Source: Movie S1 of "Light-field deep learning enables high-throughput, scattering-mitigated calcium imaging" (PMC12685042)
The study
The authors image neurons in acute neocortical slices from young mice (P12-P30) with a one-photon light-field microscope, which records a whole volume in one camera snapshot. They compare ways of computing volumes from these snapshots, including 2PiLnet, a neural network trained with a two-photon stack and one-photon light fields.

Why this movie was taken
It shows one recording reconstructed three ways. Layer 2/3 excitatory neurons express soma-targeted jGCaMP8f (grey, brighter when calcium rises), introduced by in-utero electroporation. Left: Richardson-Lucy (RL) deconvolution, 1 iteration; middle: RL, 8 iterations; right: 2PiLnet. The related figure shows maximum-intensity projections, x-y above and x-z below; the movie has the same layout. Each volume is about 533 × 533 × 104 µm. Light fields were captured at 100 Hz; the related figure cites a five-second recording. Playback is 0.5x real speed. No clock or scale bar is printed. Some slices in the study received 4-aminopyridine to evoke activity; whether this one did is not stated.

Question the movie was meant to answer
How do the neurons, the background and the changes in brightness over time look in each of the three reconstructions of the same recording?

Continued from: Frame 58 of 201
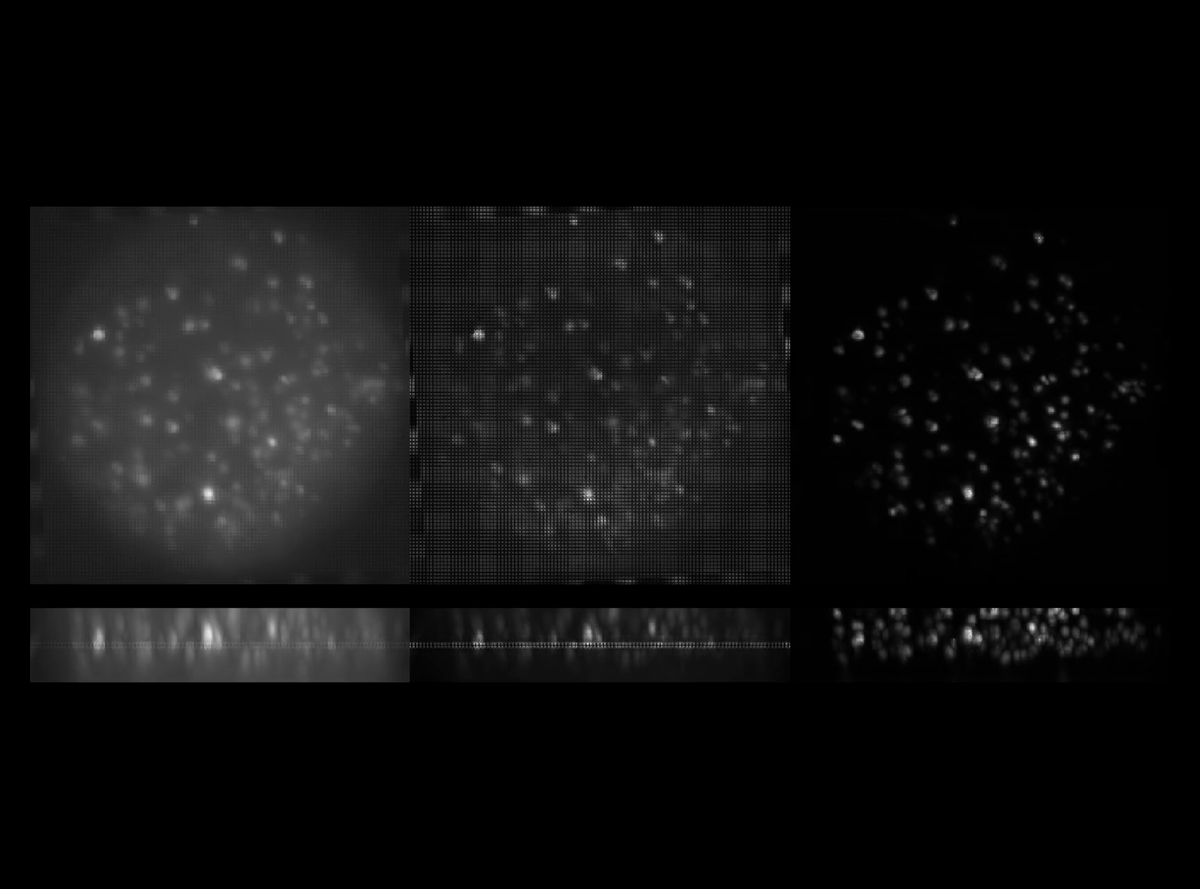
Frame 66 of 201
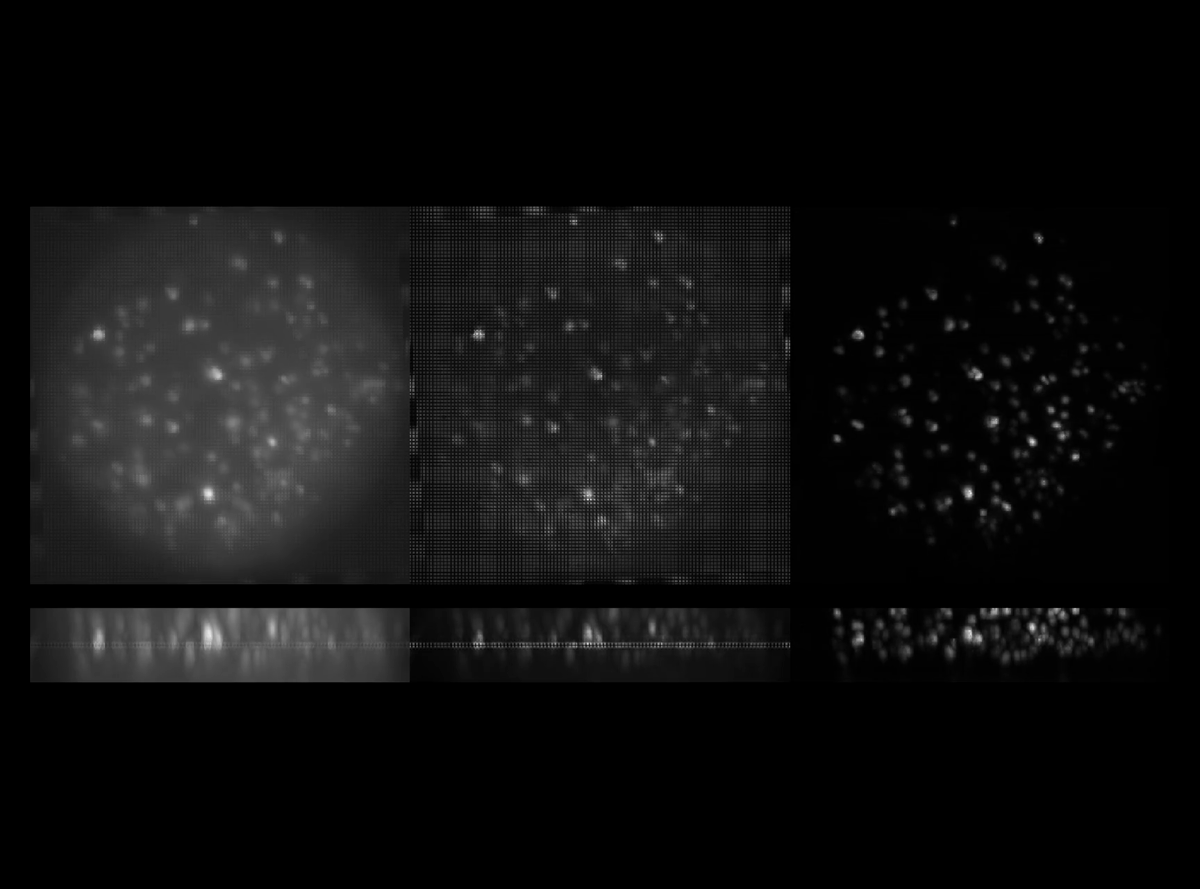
The middle neuron is taking up calcium again, its third rise, which strengthens the case for repeated spiking. Its soma stays dim at first, then brightens over the last three frames, again about 0.65 s after the rise before. With one RL iteration its slanted depth streak returns beside the brightest neuron's, and 2PiLnet shows a proportional gain just as clear. The side-by-side pair's active soma rises for the fourth time, keeping its own spacing of about half a second.

A neuron on the far side of the brightest soma fires early in the interval. It roughly doubles in 2PiLnet but barely lifts out of the haze in the RL views, so the three reconstructions do not weight every cell alike. The neighbour of the bright edge neuron that had just fired reaches its peak and begins to clear.

Beside the fourth neuron, a faint soma brightens at the end. RL renders it as a broad speckled patch; 2PiLnet places one compact spot inside a ring of weak somata that do not change. One neuron at an unfavourable depth is therefore more likely than a local group firing together.

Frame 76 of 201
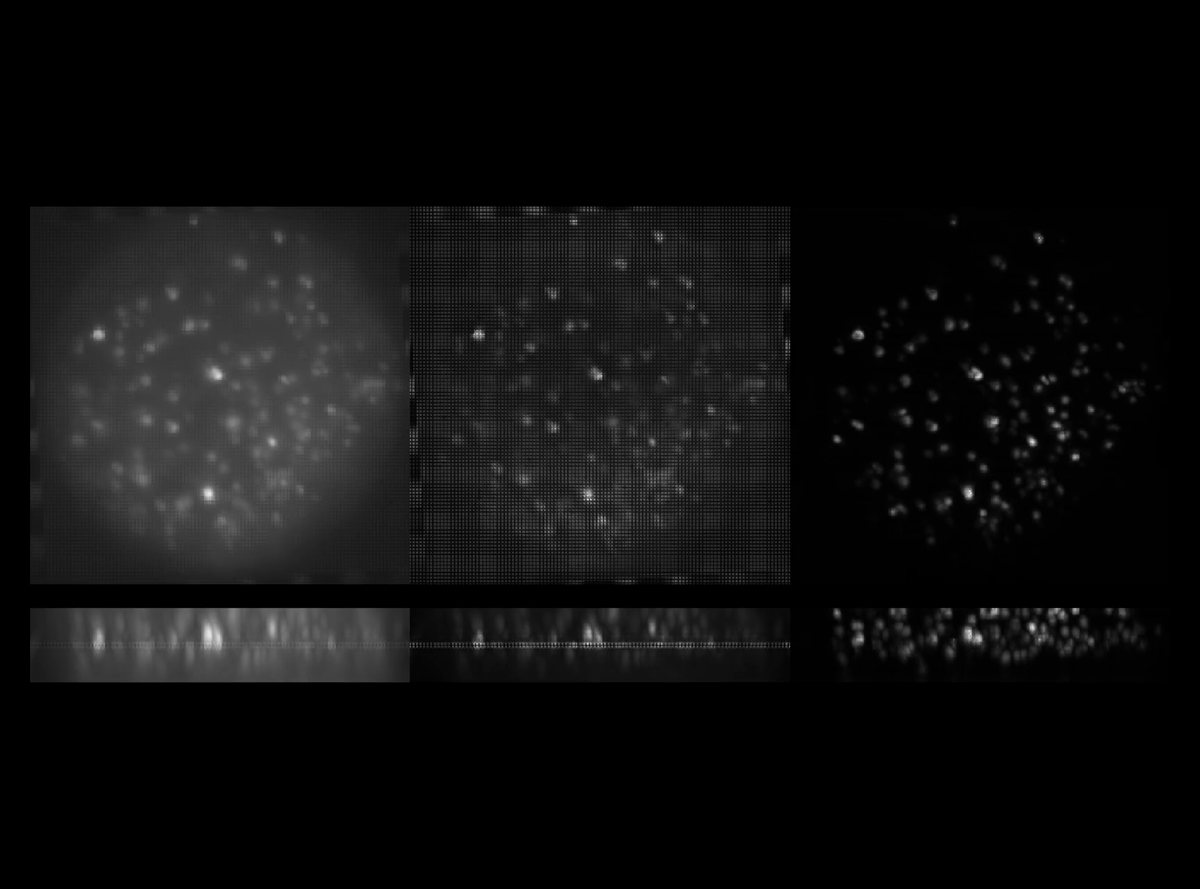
A neuron between the side-by-side pair and the patch edge, dark until now, fires strongly. Its soma climbs over the first few frames to several times its earlier brightness in 2PiLnet and by over a third with one RL iteration, then holds. A close neighbour lights up abruptly at the very end. If the movie spans five seconds, about a quarter of a second separates the two, so they are probably two cells firing in turn rather than one spreading source, though light shared between touching somata could blur their timing.

The faint neuron beside the fourth one keeps gaining calcium, but slowly. Such a prolonged climb is not what one spike gives with jGCaMP8f, so repeated spiking is more likely. The weak somata around it stay the same, which supports a single source.

The middle neuron rises a little further and then stays raised, so calcium entry may be roughly offsetting clearance. The side-by-side pair's active soma and the neuron beyond the brightest soma are clearing calcium from their last transients. Most other somata stay steady, with no spread of activity through the labelled network.

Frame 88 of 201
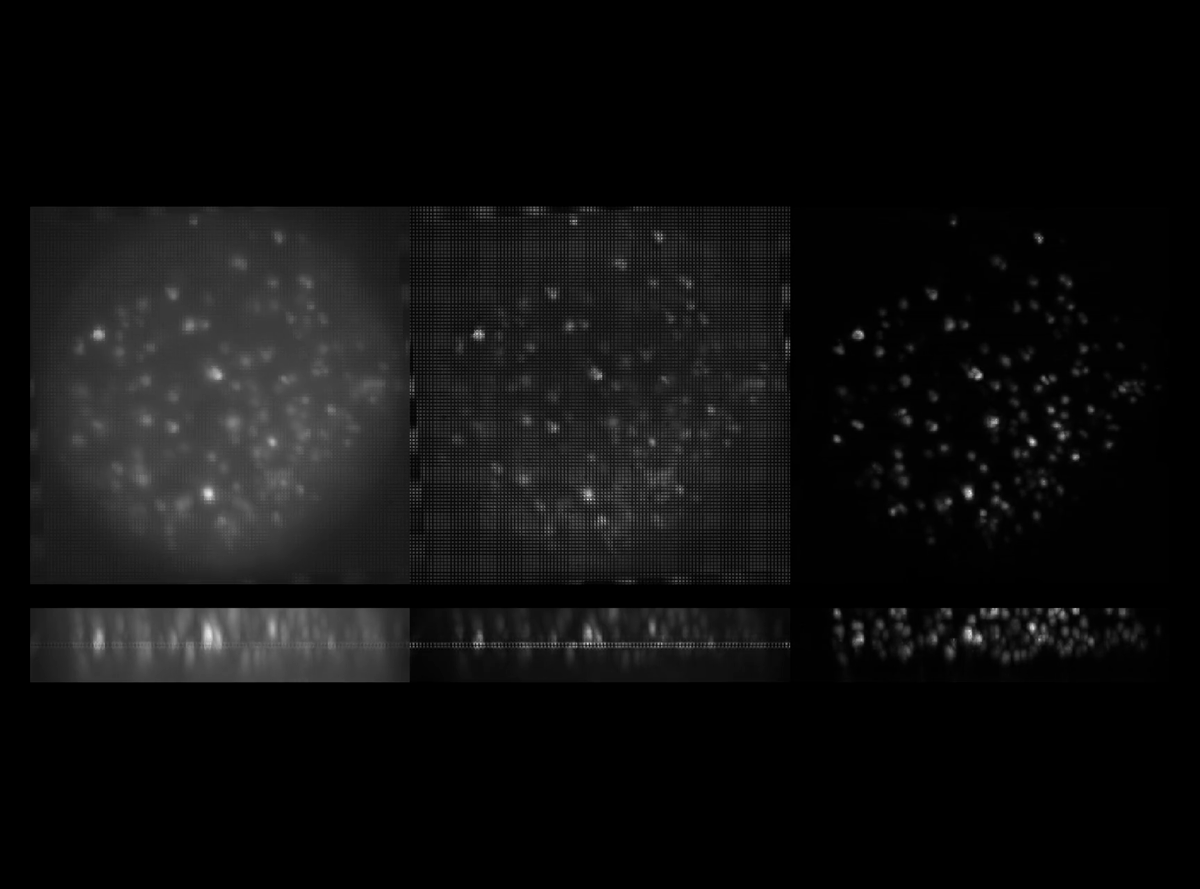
Several neurons are clearing calcium while others fire again. The middle neuron loses much of its third transient: its soma fades in all three reconstructions, so firing has probably slowed. The neuron between the side-by-side pair and the patch edge, and its close neighbour, dim quickly at first and then more gradually, as expected when extrusion overtakes entry.

The side-by-side pair's active soma rises for the fifth time near the end. It starts from a higher level than before earlier rises, so it is taking in calcium faster than it clears it and the transients are adding up. A neighbour of the bright edge neuron also fires again, about 0.9 s after its last transient if the movie spans five seconds, and by more than half in 2PiLnet.

The faint neuron beside the fourth one holds its calcium with little loss, now for about half a second. One spike should have faded well before then with jGCaMP8f, so repeated spiking or prolonged calcium elevation is more likely. Neighbouring somata stay steady in all three reconstructions, so this signal has not visibly recruited other labelled neurons.

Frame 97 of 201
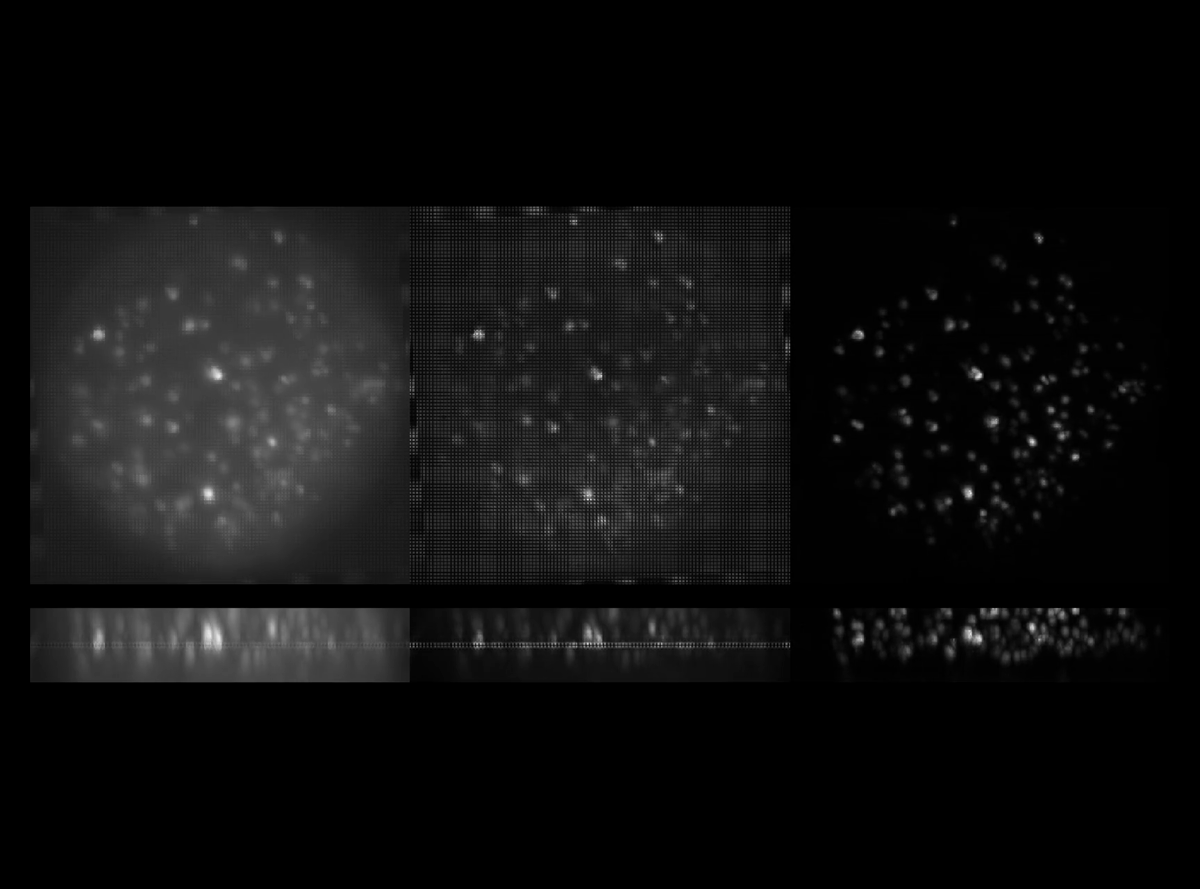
The middle neuron fires again before clearing the calcium from its third rise, so the new entry adds to what remains. Its soma brightens steadily through the interval and ends above any earlier peak. With one RL iteration, its slanted depth streak gains on that of the brightest neuron, which barely changes. If the movie spans five seconds, the climb takes about 0.15 to 0.2 s, so a burst of several spikes is more likely than one. This is the fourth rise in a run spaced roughly 0.6 to 0.7 s apart, each recent one from a higher floor, which supports repeated spiking over slow clearance alone. The rise is as marked in 2PiLnet, where the soma gains more than a fifth, as in the RL views.

The faint neuron beside the fourth one is now clearing calcium; in 2PiLnet its spot loses nearly half its brightness, while the weak somata around it stay the same. The bright edge neuron's neighbour is also clearing. Most other somata stay steady, with no sign that the middle neuron's firing has recruited labelled neighbours.

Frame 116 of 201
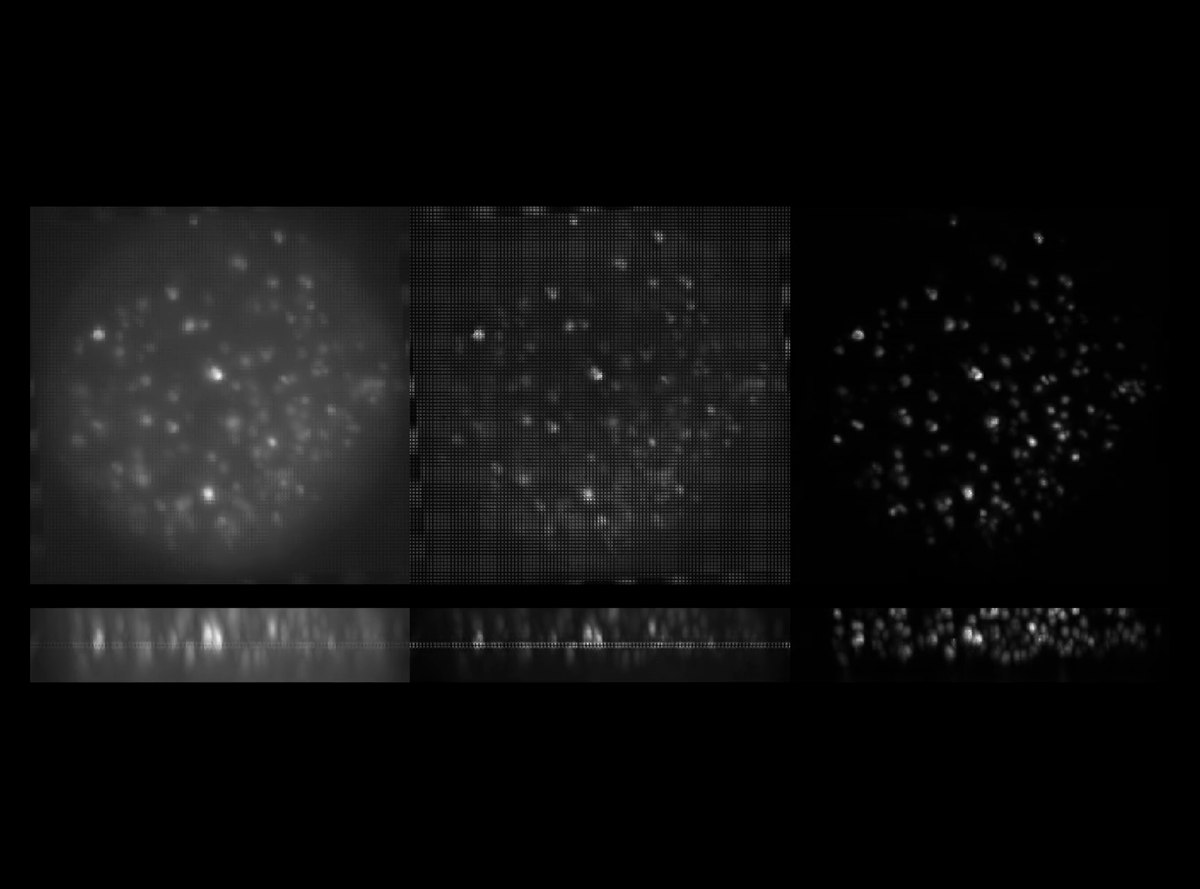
The middle neuron clears part of its calcium and then fires again. Its soma fades for about two thirds of the interval, then climbs over a few frames to a new high, about half a second after its previous rise if the movie spans five seconds. What looks like a plateau is therefore a run of transients adding up, and the cell now rivals the brightest soma. The side-by-side pair's active soma does the same, dipping and then rising for the sixth time.

The faint neuron beside the fourth one finishes clearing. In 2PiLnet its spot falls close to its former darkness while the weak somata around it persist unchanged, so those are separate, steady cells rather than part of its signal. The whole transient lasted over a second, far slower than jGCaMP8f's unbinding, so tapering spikes or slow extrusion of a large load probably set the pace.

New cells also fire: a faint neuron near the patch margin, not far from the brightest soma, brightens about fivefold in 2PiLnet but modestly with RL, and another beyond the middle neuron repeats its brief early transient. Most other somata hold steady.

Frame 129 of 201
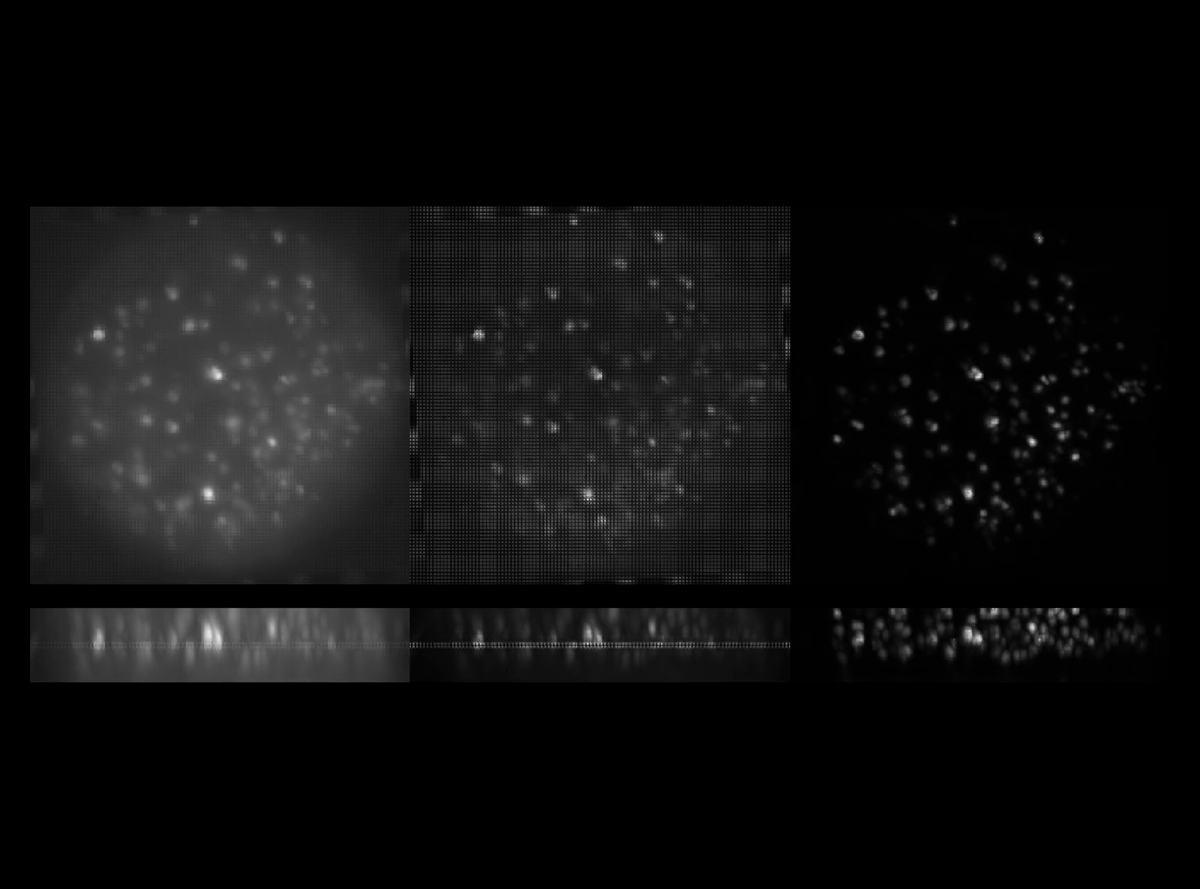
The neuron near the bright edge soma that first lit up about 1.4 s into the recording fires again. Its soma rises over a few frames midway and more than doubles in 2PiLnet, then starts to clear. If the movie spans five seconds, its two transients are about 1.65 s apart, so it fires much less often than the middle neuron.

The middle neuron is clearing calcium after its latest rise, and its soma fades slightly but steadily in all three reconstructions. It stays far above its early level because each fall is smaller than the rise before it. The side-by-side pair's active soma fades in the same way. The faint neuron near the patch margin loses about half of its brightness in 2PiLnet, and the one beyond the middle neuron returns to near-darkness.

The faint neuron beside the fourth one stays at its dim baseline, so its recovery is complete; the weak somata around it are resting fluorescence. Other somata hold steady in all three reconstructions, arguing against appreciable bleaching or drift over this interval.

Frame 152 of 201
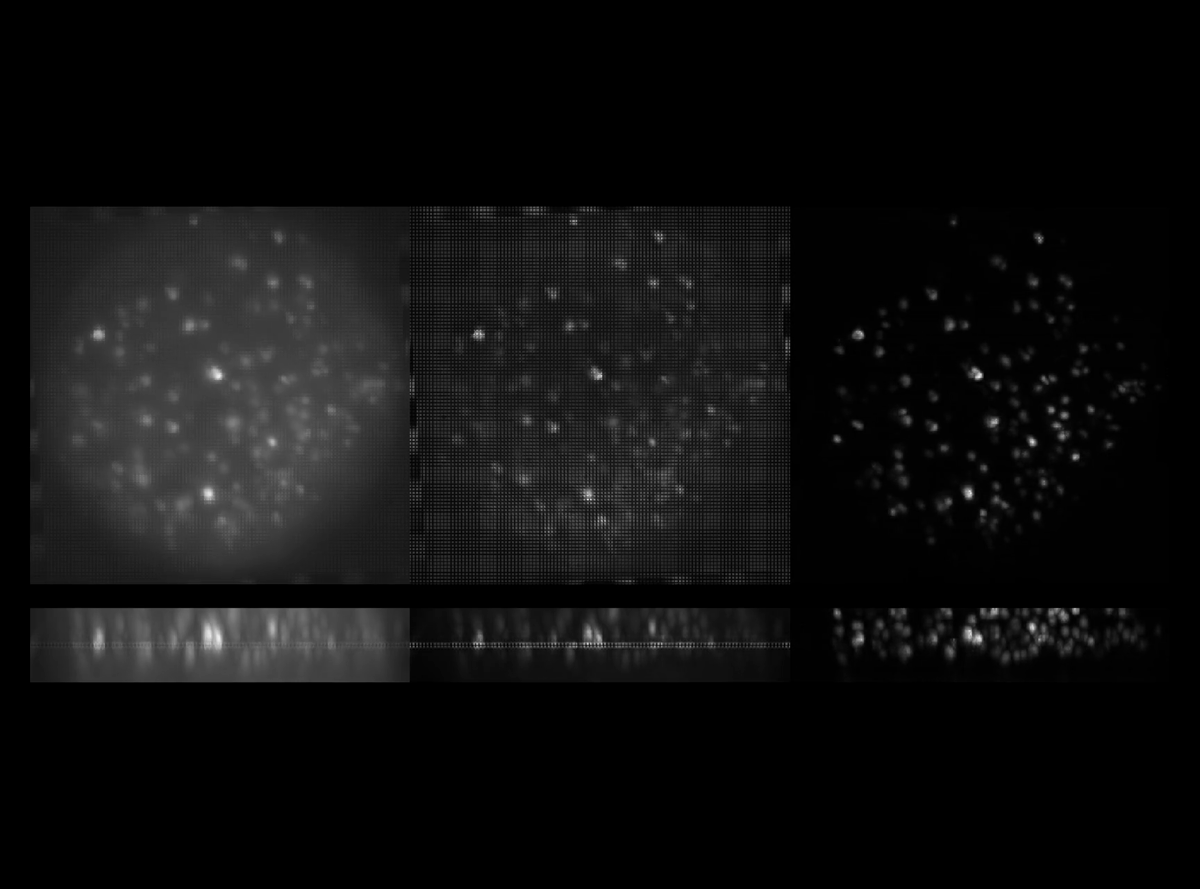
The middle neuron and the active soma of the side-by-side pair both take up calcium again early in the interval, within about 50 ms of each other if the movie spans five seconds, then fade slightly. Earlier their rises were out of step, so this may be chance rather than coupling. The new gains are smaller than the early ones and start from a high floor. Calcium may be entering before the last load is cleared, or jGCaMP8f may be nearing the top of its range.

A soma on the far side of the pair brightens slowly throughout, gaining about half again in 2PiLnet. This long, smooth climb is unlike the abrupt transients of other cells and suggests a sustained train of spikes, or calcium entry below spike threshold. Shorter events continue too: a neighbour of the bright edge neuron fires and recovers, and the dense-region neuron that fired early lights up again in the last frames.

The weak somata beside the fourth neuron do not change beyond their frame-to-frame noise. The brightest soma and most other neurons hold steady.

